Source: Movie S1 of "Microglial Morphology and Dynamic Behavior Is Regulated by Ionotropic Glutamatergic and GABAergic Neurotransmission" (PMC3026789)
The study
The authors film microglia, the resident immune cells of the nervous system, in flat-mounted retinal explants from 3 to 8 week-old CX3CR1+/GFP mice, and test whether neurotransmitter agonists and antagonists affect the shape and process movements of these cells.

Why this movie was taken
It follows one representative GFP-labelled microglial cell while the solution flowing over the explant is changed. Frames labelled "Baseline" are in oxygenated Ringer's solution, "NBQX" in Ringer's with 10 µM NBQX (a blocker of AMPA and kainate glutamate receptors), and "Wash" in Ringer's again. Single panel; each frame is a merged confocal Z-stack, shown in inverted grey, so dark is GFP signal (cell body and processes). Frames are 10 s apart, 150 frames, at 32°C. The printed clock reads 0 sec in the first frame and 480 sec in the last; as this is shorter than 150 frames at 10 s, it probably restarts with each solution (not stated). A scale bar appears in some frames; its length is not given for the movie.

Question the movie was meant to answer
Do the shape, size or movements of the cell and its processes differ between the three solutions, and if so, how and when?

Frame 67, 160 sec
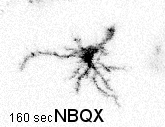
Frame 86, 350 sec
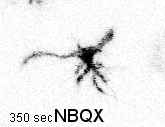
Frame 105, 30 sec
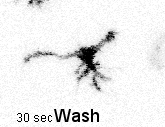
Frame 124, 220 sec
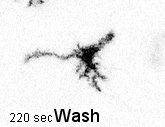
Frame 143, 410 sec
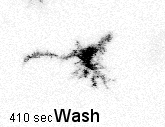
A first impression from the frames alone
Very thin, stationary threads remain after branches withdraw and stay attached near old tip positions. Seen: from about NBQX 220-260 sec faint lines continue past the thick stubs. The lower one is clear and bent at 390 sec, reaching near the former tip. The sideways one stays nearly straight and is faintly visible again in wash. Inference: cytoplasm withdraws while a membrane tether stays anchored, like the retraction fibres of other migrating cells. Anchored tips would mean that surveying microglia hold adhesions at distant sites, and that apparent territory loss overstates loss of physical contact.

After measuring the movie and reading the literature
Retracting microglial branches leave hair-thin threads behind
In two filmed immune cells of the retina treated with a glutamate blocker, most withdrawn branches left a faint residue along their old paths, in the clearest cases a hair-thin thread lasting for minutes.

Microglia constantly extend and withdraw branches. The first reader saw faint lines beyond withdrawn branches and proposed membrane tethers anchored at old tips. The lines are real and follow old branch paths; tip anchoring is not shown and cannot be tested with these films.

Two cells were filmed under NBQX alone, and both show it. In the main cell 7 of 9 withdrawn segments, and in the S6 cell 12 of 13, left residue above a 99% null. Every pixel exceeded the null in only 2 of 9 and 9 of 13, so residue is often partial. Searching for faint lines without choosing end points, 92% (main) and 69% (S6) of their pixels fall within 1.5 pixels of the old branch skeleton, against 5-6% of surrounding area. The remaining 31% in S6 is something else, possibly new filopodia.

The main side thread is clearest. Its stub withdrew about 25 pixels while the thread end stayed near the old tip and its centre moved under 1 pixel sideways. It then dimmed and shortened late in wash. Noise is independent between frames and an empty region gives no such lines.

Shape argues against a simple taut tether as the general rule: 2 of 4 traced threads are bent, and the S6 one keeps its curve and kink for minutes. These are slack, held at several points, or confined by neighbouring tissue. The two straight ones could be tip-anchored.

Several results limit the claim. Three of 22 segments left nothing above null, and a branch lost in baseline left nothing in its distal half. Above-null residue also appears in baseline periods of five movies (37-69% of lost pixels), so NBQX need not be the cause, though dim branches still withdrawing contaminate that test. S5 with NBQX plus ATP shows almost none. Regrowth followed one old path in the main movie but another route in S6.

The paper reports shrinkage and recovery and does not mention threads in the Methods, the Results read, or the Discussion. Fig. 2A shows one faintly; Fig. 7B does not clearly. The nearest known result opened is a review summarising cAMP-induced filopodia when large processes are lost; I could not read the original. Retraction fibres of cultured microglial cells are also known.

Best account: retraction-fibre-like residual strands, about 75%. A very thin ordinary branch is optically almost equivalent. Membrane identity, adhesion and end contacts are untested. A membrane label, laser cutting of a bent thread, and integrin blockade would decide it.

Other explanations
1. Incomplete withdrawal: an ordinary but very thin branch after its swollen parts are pulled in (about 12%). For: same path, bends kept, gradual dimming; many residues are partial. Against: nothing decisive at this resolution; a single z-projection cannot separate it from the best reading.

2. Newly grown filopodia, as reported when cAMP rises and large processes are lost (about 10%). For: thin; 31% of S6 faint pixels lie off old paths and could include some. Against: 92% (main) and 69% (S6) lie on old paths, and the side thread does not move or grow.

3. Artefact: codec ghost, averaging, another cell, focus (under 3%). Against: independent noise, empty-region null of zero, two cells. Focus was not testable without Z-stacks.

4. Taut tether anchored at the tip only, the first reader's version (about 20% within the best reading, as a rule for all threads). For: side thread straight, ending near the old tip. Against: 2 of 4 traced threads bent; the outer part of a lower thread fades first.

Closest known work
Nearest opened: PMC7982483 (review, opened by keyword), summarising Bernier et al. 2019: raised cAMP reduces large microglial processes but increases filopodia. Same: thin protrusions while bulky processes are lost. Left as new: strands lying on the withdrawn branches' own paths and, for the side thread, nearly still for minutes. The original Bernier paper did not come up in the search and was not read, so its movies may show the same thing.

PMC13572864 (opened by keyword): retraction fibres with migrasomes in cultured human microglial HMC3 cells. Same: microglial retraction fibres. Different: cell line under high glucose and hypoxia, not branch withdrawal in tissue.

PMC5783715 (opened by keyword): THIK-1 block evokes retraction of microglial processes. Same: drug-evoked retraction. Different: no residual threads in the passages read.

PMC9786993 (abstract only): retraction fibres behind migrating cells. Different: whole-cell migration.

PMC8527836 (abstract only): F-actin connections between microglia. Different: they join cells.

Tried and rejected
- Codec ghosting or averaging: rejected.
- Threads as tracks for regrowth: 1 of 2 cases examined. In the main movie one lower path was reoccupied in wash (contrast 0.5 to 28); in S6 regrowth took another path and the thread was gone. Rejected as a rule.
- Every withdrawn branch leaves a thread: rejected. 3 of 22 segments were below null, and S6's upper-right distal half left nothing.
- NBQX specificity: not established. That test has few, autocorrelated pixels and a null that favours dark background.
- Path match by traced end points was biased towards agreement; replaced by the end-point-free test.

